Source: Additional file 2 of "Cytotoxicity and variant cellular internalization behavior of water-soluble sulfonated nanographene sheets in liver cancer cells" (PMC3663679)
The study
The authors make water-soluble sulfonated graphene sheets (SGSs) from graphite, add them to cultured human liver cancer cell lines (SNU449 and Hep3B), and examine the cells with viability assays and with optical and electron microscopy.

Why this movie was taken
It follows live Hep3B cells in one field after pre-warmed SGSs are added; the matching figure gives 10 µg/ml. A separate movie shows cells without SGSs. This is a single bright-field panel, with no fluorescent marker; cells and material are seen by transmitted light. Cells were grown as a non-confluent layer on glass and kept at 37°C, 5% CO2, under a ×60 oil objective. Each frame merges in-focus light from eight planes 1 µm apart. The methods state one acquisition every 15 min, but the movie's exact frame interval is unsure. The printed clock, apparently h:min:s, runs from 00:01:16 to 16:51:16. Scale bar 10 µm. The large 'iSkysoft' logo is a software watermark. No structure is labelled in the frames.

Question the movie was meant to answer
How do Hep3B cells and the added graphene material behave in relation to each other over about 17 h?

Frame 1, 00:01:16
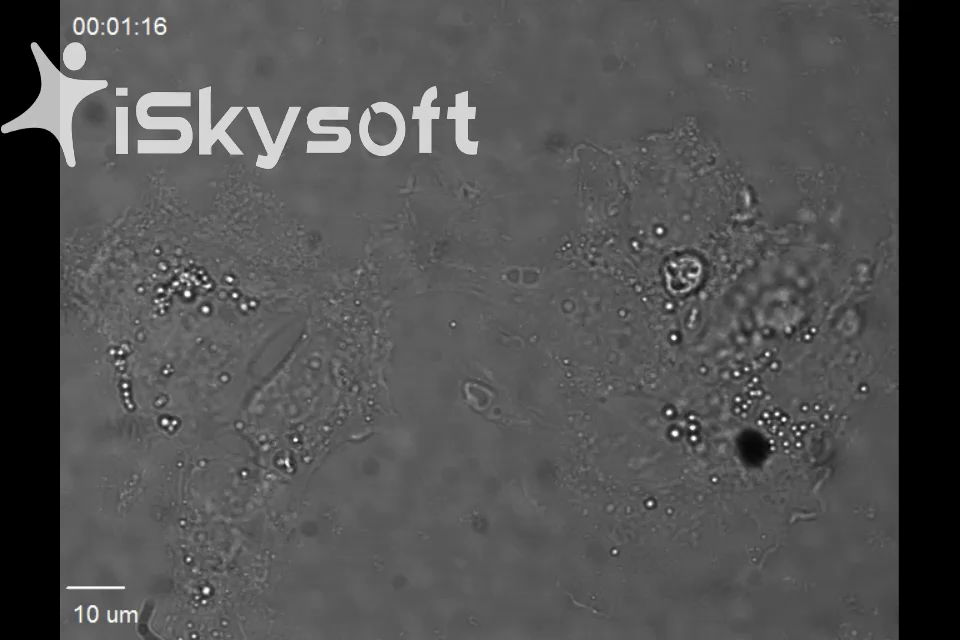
Hep3B cells are epithelial liver cancer cells that grip the glass, spread into thin sheets and crawl by pushing out actin-driven lamellae at their edges. Here two spread groups face each other across a gap, and a folded ruffle well ahead of the right-hand granular cytoplasm suggests that very thin lamella already reaches into it. Their flat margins barely bend the light, while the thicker cytoplasm is packed with granules. The small, highly refractile spheres clustered inside the cells are probably lipid droplets, common in hepatocyte-derived cells, though without a label some could be other vesicles. A vesicle-filled round body about 7 µm wide in the right-hand group may be a large vacuole or a cell fragment lying on the cells. Beside it, a blurred cluster of globules stands taller than the spread cells, perhaps a rounded or blebbing cell. It is there before any long SGS exposure.

The experiment asks whether such cells ignore, collect, engulf or are harmed by sulfonated graphene. Graphitic carbon absorbs light strongly, so the compact, opaque body about 6 µm across, beside the droplets in the right-hand group, is probably an SGS aggregate. It already overlaps a cell at the first time point, but merging eight planes hides whether it sits on the membrane or inside. Engulfing something this large would usually require actin-driven, phagocytosis- or macropinocytosis-like uptake. For now the cells remain attached and spread, with no widespread rounding, giving a baseline for later movement or damage.

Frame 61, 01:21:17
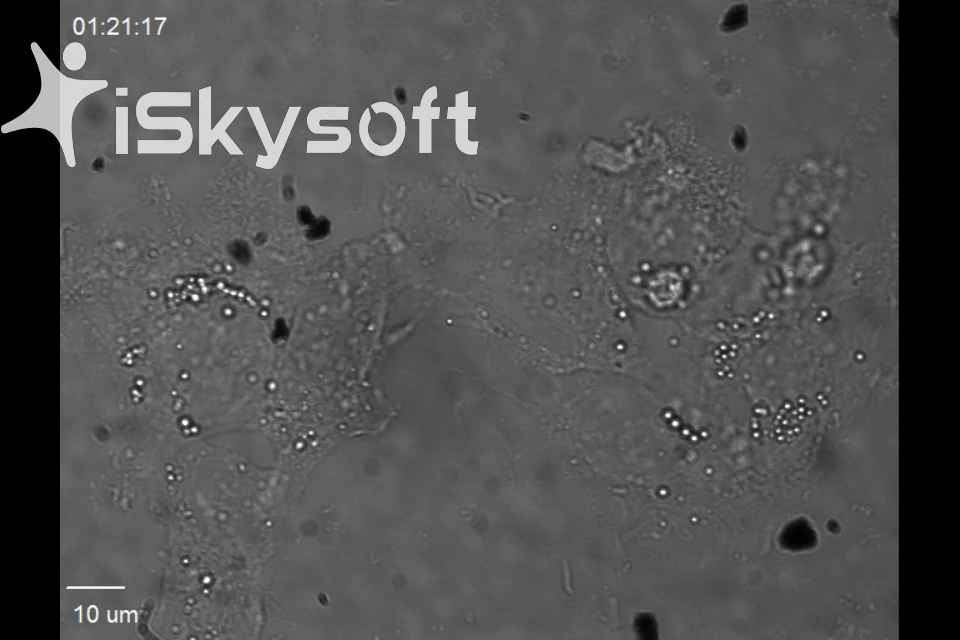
Over these 80 minutes SGS aggregates reach the cell layer, and the Hep3B cells stay attached and motile among them. Opaque bodies accumulate on glass and cells, probably by settling from the medium. The large aggregate beside the droplets slides outward step by step between about 11 and 51 minutes, ending some 16 µm away outside the group, and then stays nearly still. That argues against my suggestion that it might be engulfed: it was probably loosely resting on or above the cell. Its outward course is also opposite to rearward actin flow.

In the left-hand group, one aggregate stays at the boundary between two cells from 11 minutes onward. Others now gather along the upper margin, one apparently carried about 25 µm from the gap side. Rearward actin flow could drag membrane-bound particles this way, but drift is possible and uptake is unproven.

Ruffled edges fold and extend into the gap, and droplets regroup into rows, probably through cytoskeletal transport. No widespread rounding or blebbing indicates early toxicity.

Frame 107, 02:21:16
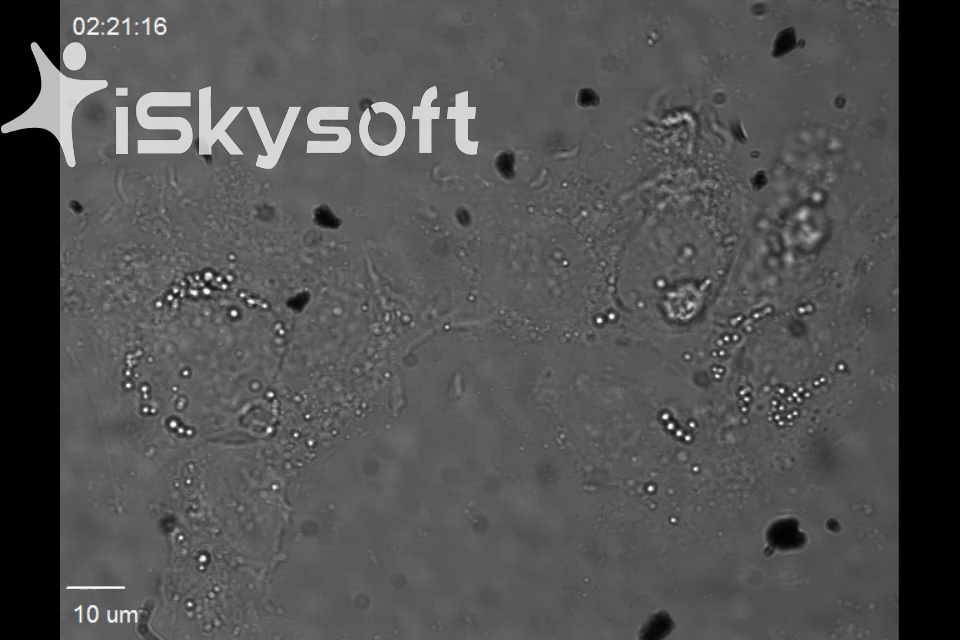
The two Hep3B groups now appear to join across part of the gap. Their thin lamellae, separate and ruffled earlier, form a nearly continuous concave margin from about 01:31 onward. A smooth inward arc like this is typical of an edge under actomyosin tension between adhesion points, as measured in U2OS cells (PMC8391736), but whether junctions have formed can't be seen here.

SGS contact is mixed. The aggregate at the boundary between two left-hand cells shifts only about 6 µm, so it is probably attached, or held between them. Another, blurred and so likely above the cell, crosses onto the droplet cluster by 01:31 and is gone by 01:41. Such visits weaken my earlier idea that rearward actin flow gathers aggregates; drift explains many of them.

Small ring-like vesicles cluster near that boundary by about 01:41 and give way to one larger ring, about 5 µm wide, by 02:21. They may be macropinosomes that fuse, with no visible carbon inside. Droplets increasingly outline a clear central region, probably the nucleus. Continued spreading and ruffling argue against acute toxicity.

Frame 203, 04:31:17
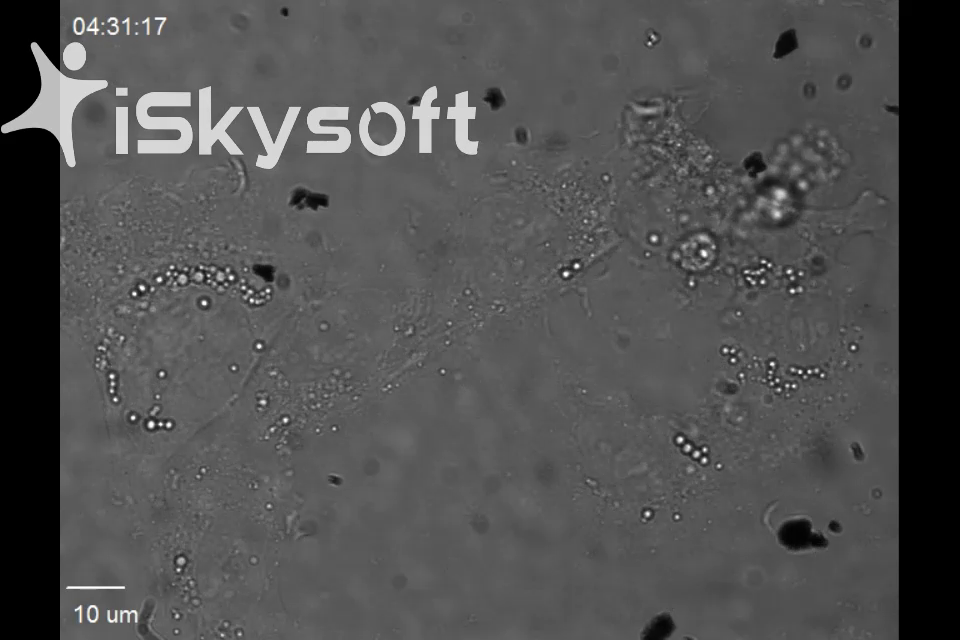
The Hep3B sheets keep remodelling, and the link between groups becomes straighter and probably tauter. From about 04:01 the concave margin gives way to a granule-lined, fibrous diagonal band, as expected if actomyosin bundles align under tension. The upper right-hand cell alternates between states: a large ruffle at 03:01, a narrow tapered process at 03:21 to 03:51, then ruffling again, suggesting repeated protrusion and retraction rather than steady advance.

In the left-hand group, the boundary aggregate shifts about 8 µm and ends against the droplet arc, which itself moves a shorter distance the same way. This strengthens the case for attachment to the cell, though not for uptake. The nearby ring-like vesicle lasts to 03:31 at about 6 µm, then vanishes within one 10-minute step, perhaps by opening to the outside or collapsing. It never visibly holds carbon. Just outside the cell margin, two SGS pieces come to lie side by side by 03:21 and then do not move, so they are probably stuck to the glass: clustering needs no cell.

The vesicle-filled round body travels with its cell, so it is probably internal or firmly attached. Active edges still argue against widespread acute toxicity.

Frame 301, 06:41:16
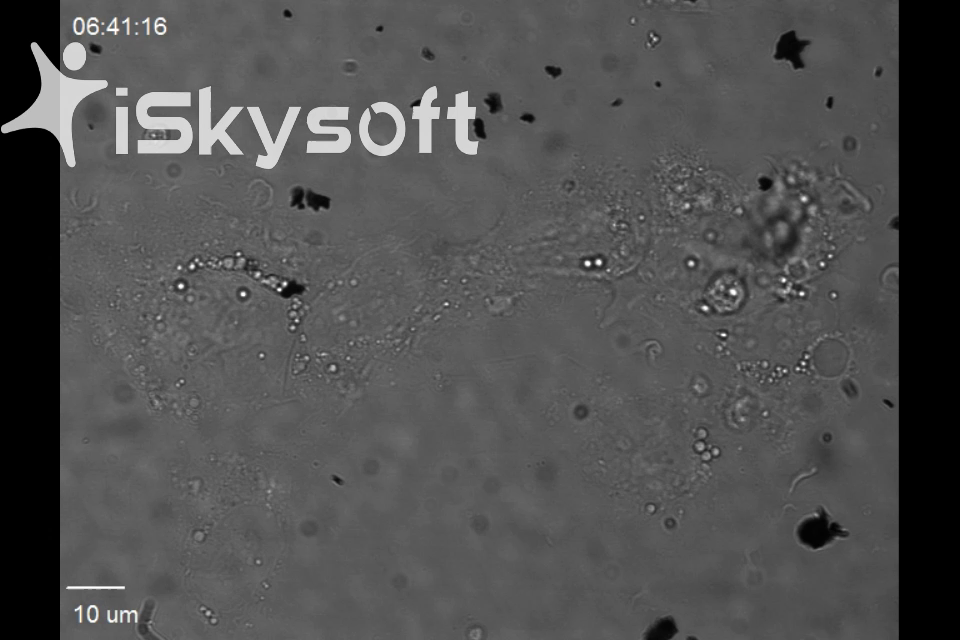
The Hep3B cells keep reshaping, and the left-hand boundary aggregate now changes sides relative to its cell's droplets. It sits outside the droplet arc until about 05:11, crosses by 05:51 and ends at 06:41 on a shortened, reorganised arc, beside the probable nucleus. This long association suggests firm attachment. It also fits uptake with inward transport, but sliding over the cell surface would look the same in merged planes.

In the right-hand group, ruffles rise at the outer margin at 05:31 to 05:41, and by 05:51 a cluster of clear vesicles lies at the same margin. By 06:41 one round vacuole about 7 µm wide remains beside the droplets, its neighbours gone. This sequence strongly suggests macropinocytosis followed by fusion or loss of the smaller vesicles; in macrophages one ruffle can yield several macropinosomes, which may fuse (PMC8355319). No carbon is visible inside. The upper cell loses its ruffle by 04:51, then draws back its tapered process, probably by actomyosin contraction.

Beside it, the tall, blurred globules become more compact, with an SGS piece staying at their edge. They could be a rounded, blebbing cell, but they were already there at the start, so SGSs need not have caused them. The surrounding cells remain spread.

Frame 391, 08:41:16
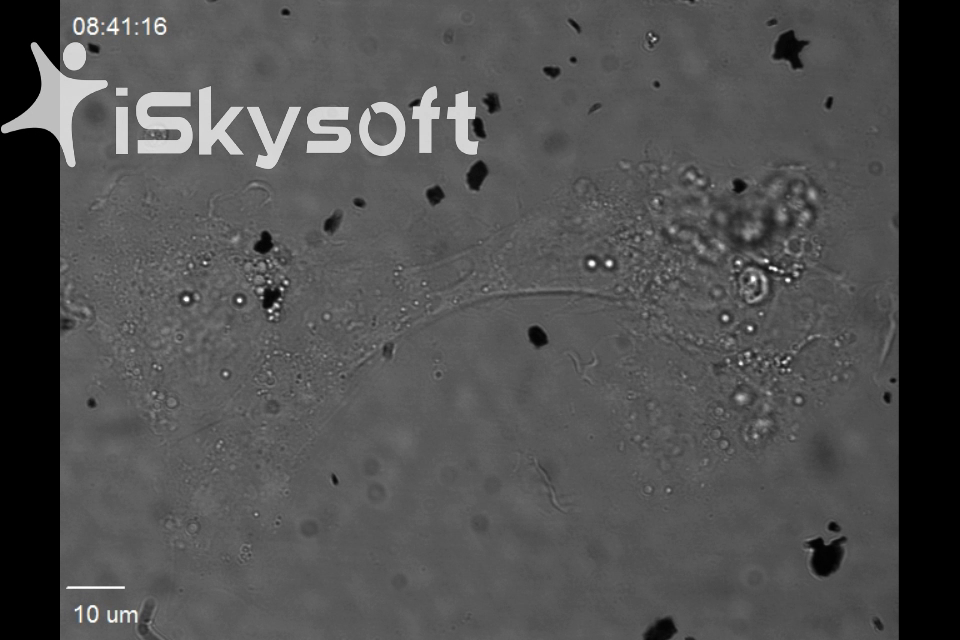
The link between the two Hep3B groups is again under obvious tension: its lower edge becomes a smooth concave arc from about 07:31 and thickens by 08:01, probably as actomyosin bundles into a contractile cable anchored at both ends. The straighter band I described earlier was therefore a passing state.

In the left-hand cell, the droplet arc collapses into a compact cluster around the boundary aggregate, which itself moves only about 4 µm. Shared gathering, perhaps by dynein-driven transport near the nucleus, makes uptake more plausible, though a surface aggregate directly above would look alike. The SGS pair, motionless at the margin for over four hours, breaks up between 07:41 and 08:01, and another aggregate appears at the cluster, probably the larger of its pieces.

In the right-hand group, the vacuole's rim fades from about 08:21, but an outline 7–8 µm wide can still be traced at 08:41, so it has lost contrast rather than collapsed. The vesicle-filled body narrows and loses granularity. The tall globular cluster broadens into several lobes, strengthening the case for local rounding or blebbing, but its cause remains unproven while neighbours stay spread.

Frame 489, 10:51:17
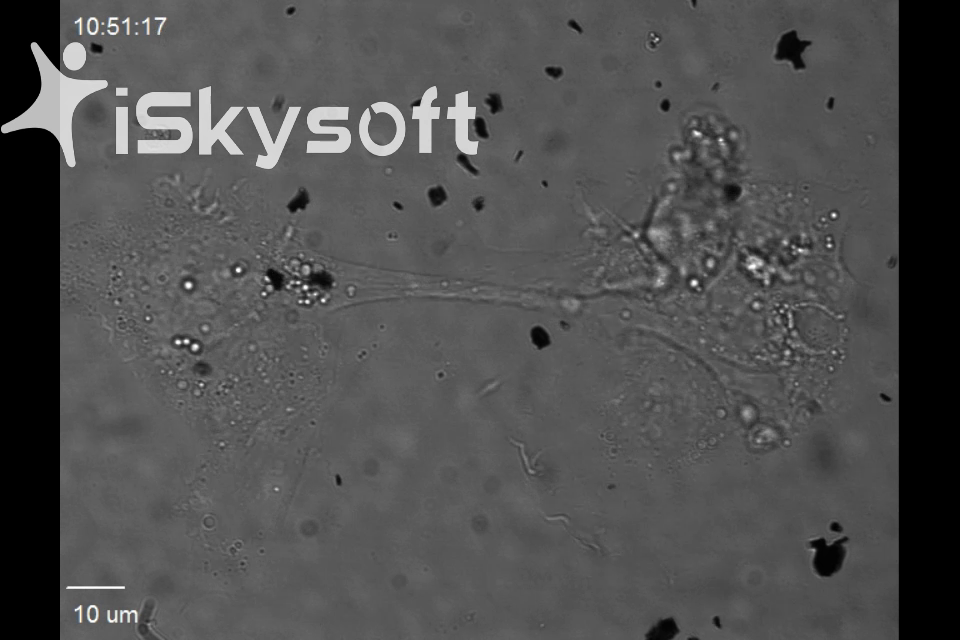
The joined lamella between the Hep3B groups gives way, and a narrow tether replaces it. By 09:01 the arched edge has buckled into a fork, and by 09:21 folds have drawn back toward each group, leaving only a faint strand. This probably reflects lost adhesions followed by actomyosin recoil, so the supposed cable was another passing state. From 09:41 a taut band spans the gap, only about 4 µm wide at its waist by 10:51.

In the left-hand cell, two SGS aggregates and the droplets between them swing through roughly a quarter turn toward the tether's base. The aggregates spread apart, then close to about 8 µm. This coordinated movement favours uptake or firm coupling to the cytoskeleton over loose resting, but merged planes still cannot prove internalization.

In the right-hand group, the globular mass becomes a column jutting outward, still carrying its SGS piece. Local injury remains possible, but fresh ruffles on the left-hand cell argue against general toxicity.

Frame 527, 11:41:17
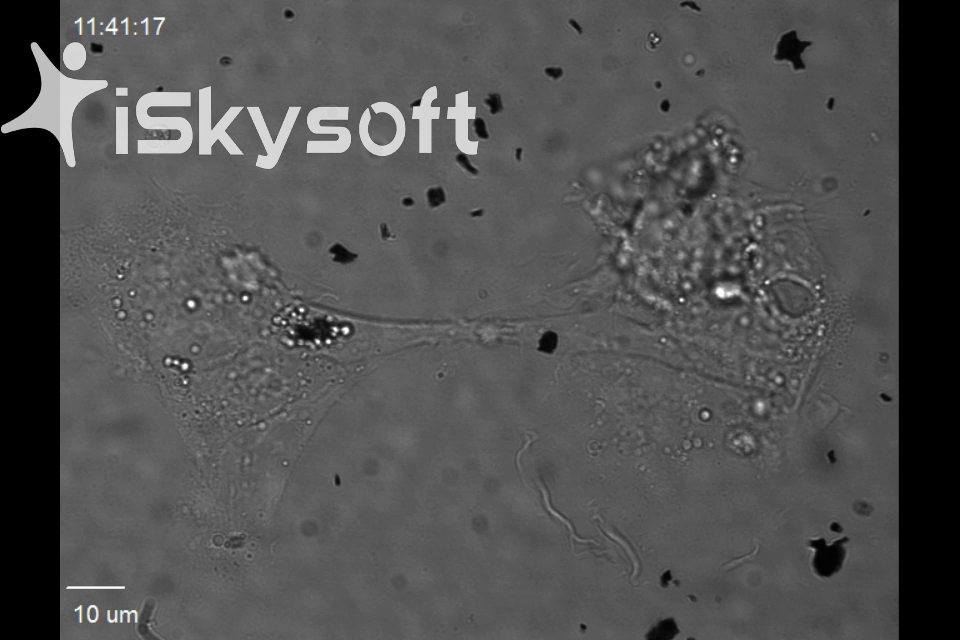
The left-hand Hep3B cell draws its SGS load together: the two aggregates close until they overlap as one opaque outline at 11:31, tightly ringed by droplets at the tether's base. Two lobes show again by 11:41, so they have probably passed over or beside each other rather than fused. That they close in and travel together with the droplets further favours uptake, or at least cytoskeletal coupling. By contrast, the aggregate at the cell's upper margin leaves between 10:51 and 11:11 and then stays still over the gap, so it was only loosely held. The nearby ruffle folds back into a vesicle-rich mound, perhaps including macropinosomes.

The tether persists, but a swelling along it moves steadily about 15 µm toward the left-hand cell, consistent with a retracting process tip or inward transport. In the right-hand group, straight folds toward the tether shorten and disappear by 11:41, while the globular column broadens into a thick, granular mound. Retraction and contraction could explain this as well as injury. Wavy lines below are probably the ruffled edge of a very thin lamella, so protrusion likely continues.

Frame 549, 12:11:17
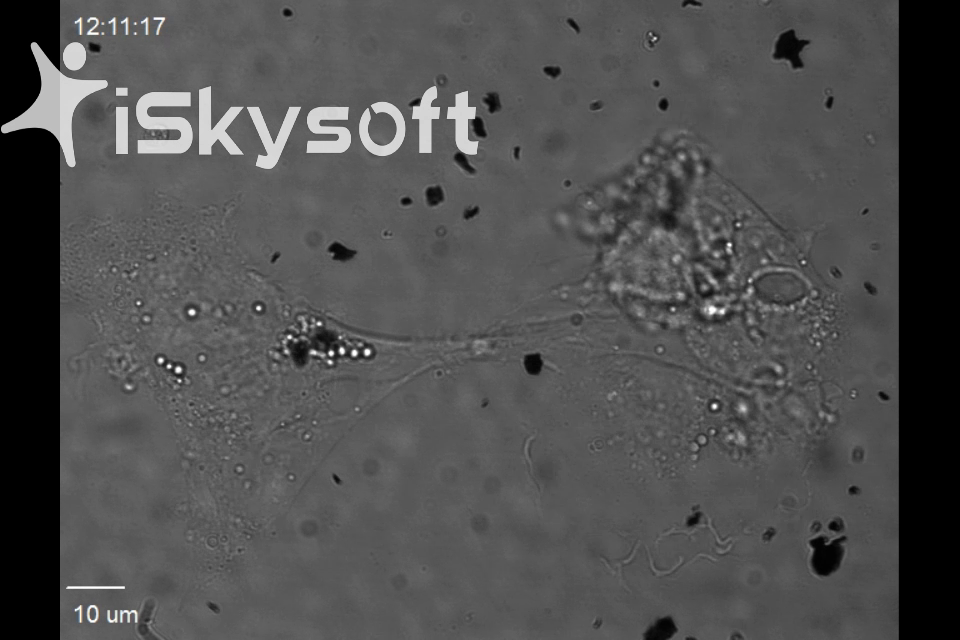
The left-hand Hep3B cell keeps its two SGS bodies separate among its droplets: they lie about 5 µm apart at 12:11, each keeping its own outline. Several droplets now line up along the tether beside them, so the case for uptake or cytoskeletal coupling is unchanged. The vesicle-rich mound beside them flattens by 11:51, as expected when a ruffle collapses.

The tether's swelling nearly pauses at mid-span, while folds fan from it toward the right-hand group. Below, the thin lamella's scalloped edge joins into a long arc at 11:51, fades by 12:01 and re-forms beside an SGS piece by 12:11, consistent with actin-driven ruffling that turns over within about 10 minutes.

In the right-hand group, a smooth domed region emerges as granules move aside, and a straight, probably tense margin forms next to it. The clear vacuole that took shape by 05:51 can be followed to here without a break; it is now a sharp oval, with no visible carbon inside. Lasting more than six hours, it is unusually stable compared with the ring-like vesicle lost earlier from the left-hand group. The blurred globules persist, so local injury remains unresolved.

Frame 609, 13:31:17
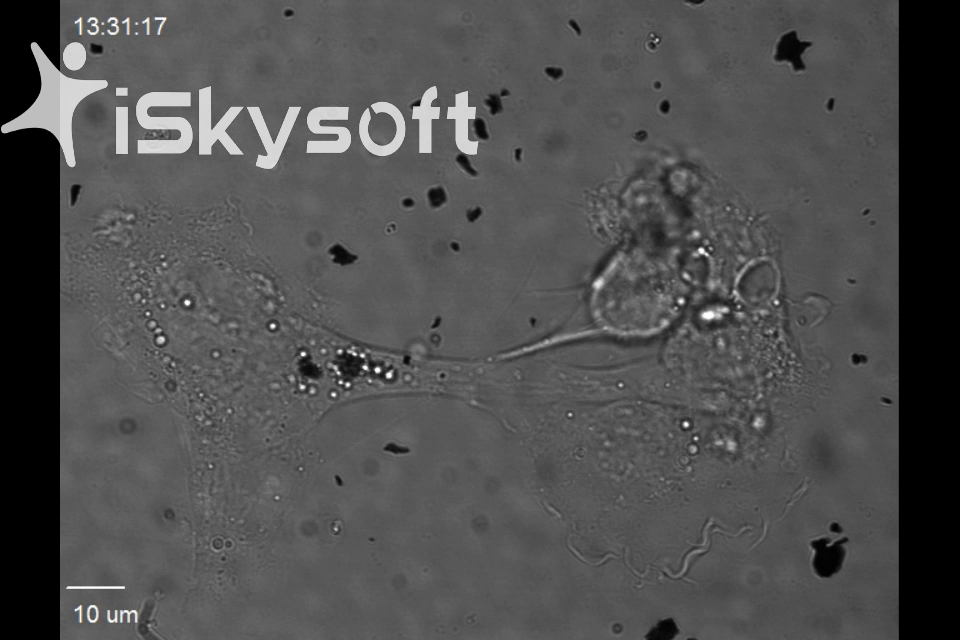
In the right-hand group, one Hep3B cell becomes distinct from its neighbours. Its granular body rounds up by 12:21. The folds I described as fanning from the tether then consolidate into a tapered process, single and about 20 µm long by 13:31, while the body becomes smooth-edged. Cortical tension with one remaining adhesion would give this shape; pre-mitotic rounding is possible, but no chromosomes are visible. The smooth outline argues against this body breaking up, though the globules above it persist and their injury remains unresolved.

The tether broadens from about 12:51 into a bridge roughly 7 µm wide with a concave lower edge. Its swelling, now a small round body on the bridge's edge, creeps another 11 µm toward the left-hand cell. That cell's two SGS aggregates shift toward the bridge with their droplets and separate to about 7 µm, further supporting cytoskeletal coupling or uptake. By contrast, the large piece near mid-bridge drifts away by 12:21.

Below, the wavy lines now form one ruffled arc fronting the lower right-hand cell, strengthening the thin-lamella interpretation. The clear vacuole rounds, still without visible carbon.

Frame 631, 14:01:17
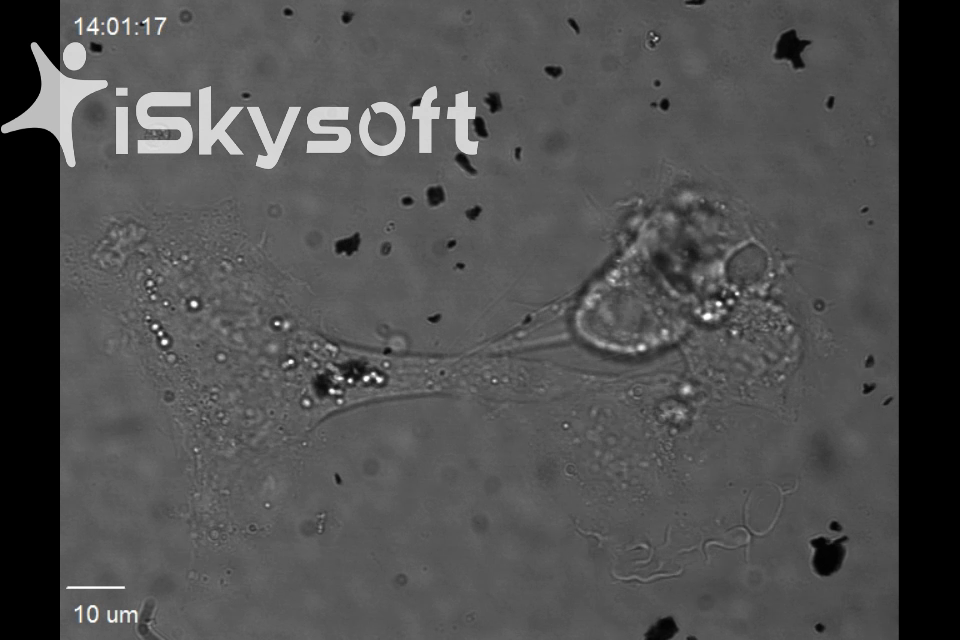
The compact Hep3B cell in the right-hand group now pulls against several anchors, and it was probably not preparing to divide. Its tapered process splits into two or more straight strands by 13:41, and the body shifts about 3 µm toward them, as expected if contraction works against strands still gripping below. An oval outline, probably an intact nucleus, shows inside by 13:51 and is clearer at 14:01, which weakens my pre-mitotic suggestion. The globules above now look continuous with this body, so they may be its own lobes or blebs rather than a separate dying cell; injury remains possible.

In the left-hand cell, the two SGS aggregates close from about 7 to 6 µm while droplets crowd around them, again fitting cytoskeletal coupling or uptake. A piece below the bridge leaves by 13:41, so it was loose.

The lower lamella's ruffled arc breaks down by 13:41 and re-forms as loops by 14:01, so protrusion continues. The clear vacuole persists, with no visible carbon.

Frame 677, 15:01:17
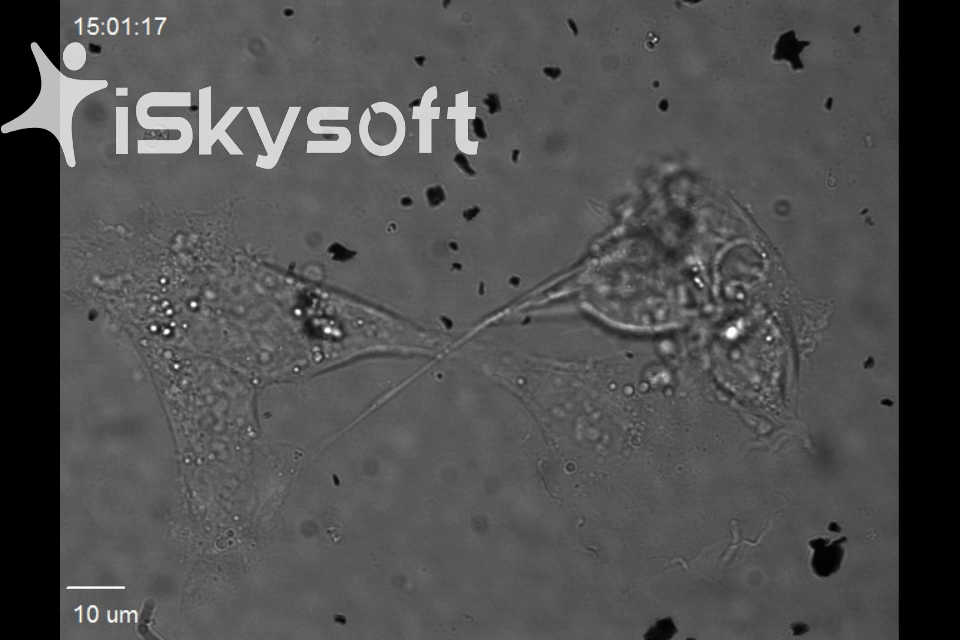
The compact Hep3B cell now shows that its process runs past the bridge. A faint straight strand appears beyond the crossing by 14:31 and thickens until, at 15:01, it reaches some 30 µm farther, toward the left-hand cell's lower limb. The process may have grown along the glass, or been uncovered as the left-hand sheet drew back. Its body changes from rounded to tapered, as expected under pull, further weakening the pre-mitotic idea.

The bridge meanwhile narrows nearly to a point as the left-hand and lower right-hand cells both acquire taut, concave margins. I probably read it too simply as one continuous link; it may have included overlapping processes.

The left-hand cell's two SGS aggregates turn from side by side to nearly stacked by 14:31, then move back toward the cell body with their droplets, about 12 µm overall. Movement in both directions with the droplets favours uptake or cytoskeletal coupling.

The lower ruffles shift and fade, while new folds form beside the thickening granular cell. The vacuole and globules persist, so injury remains unresolved.

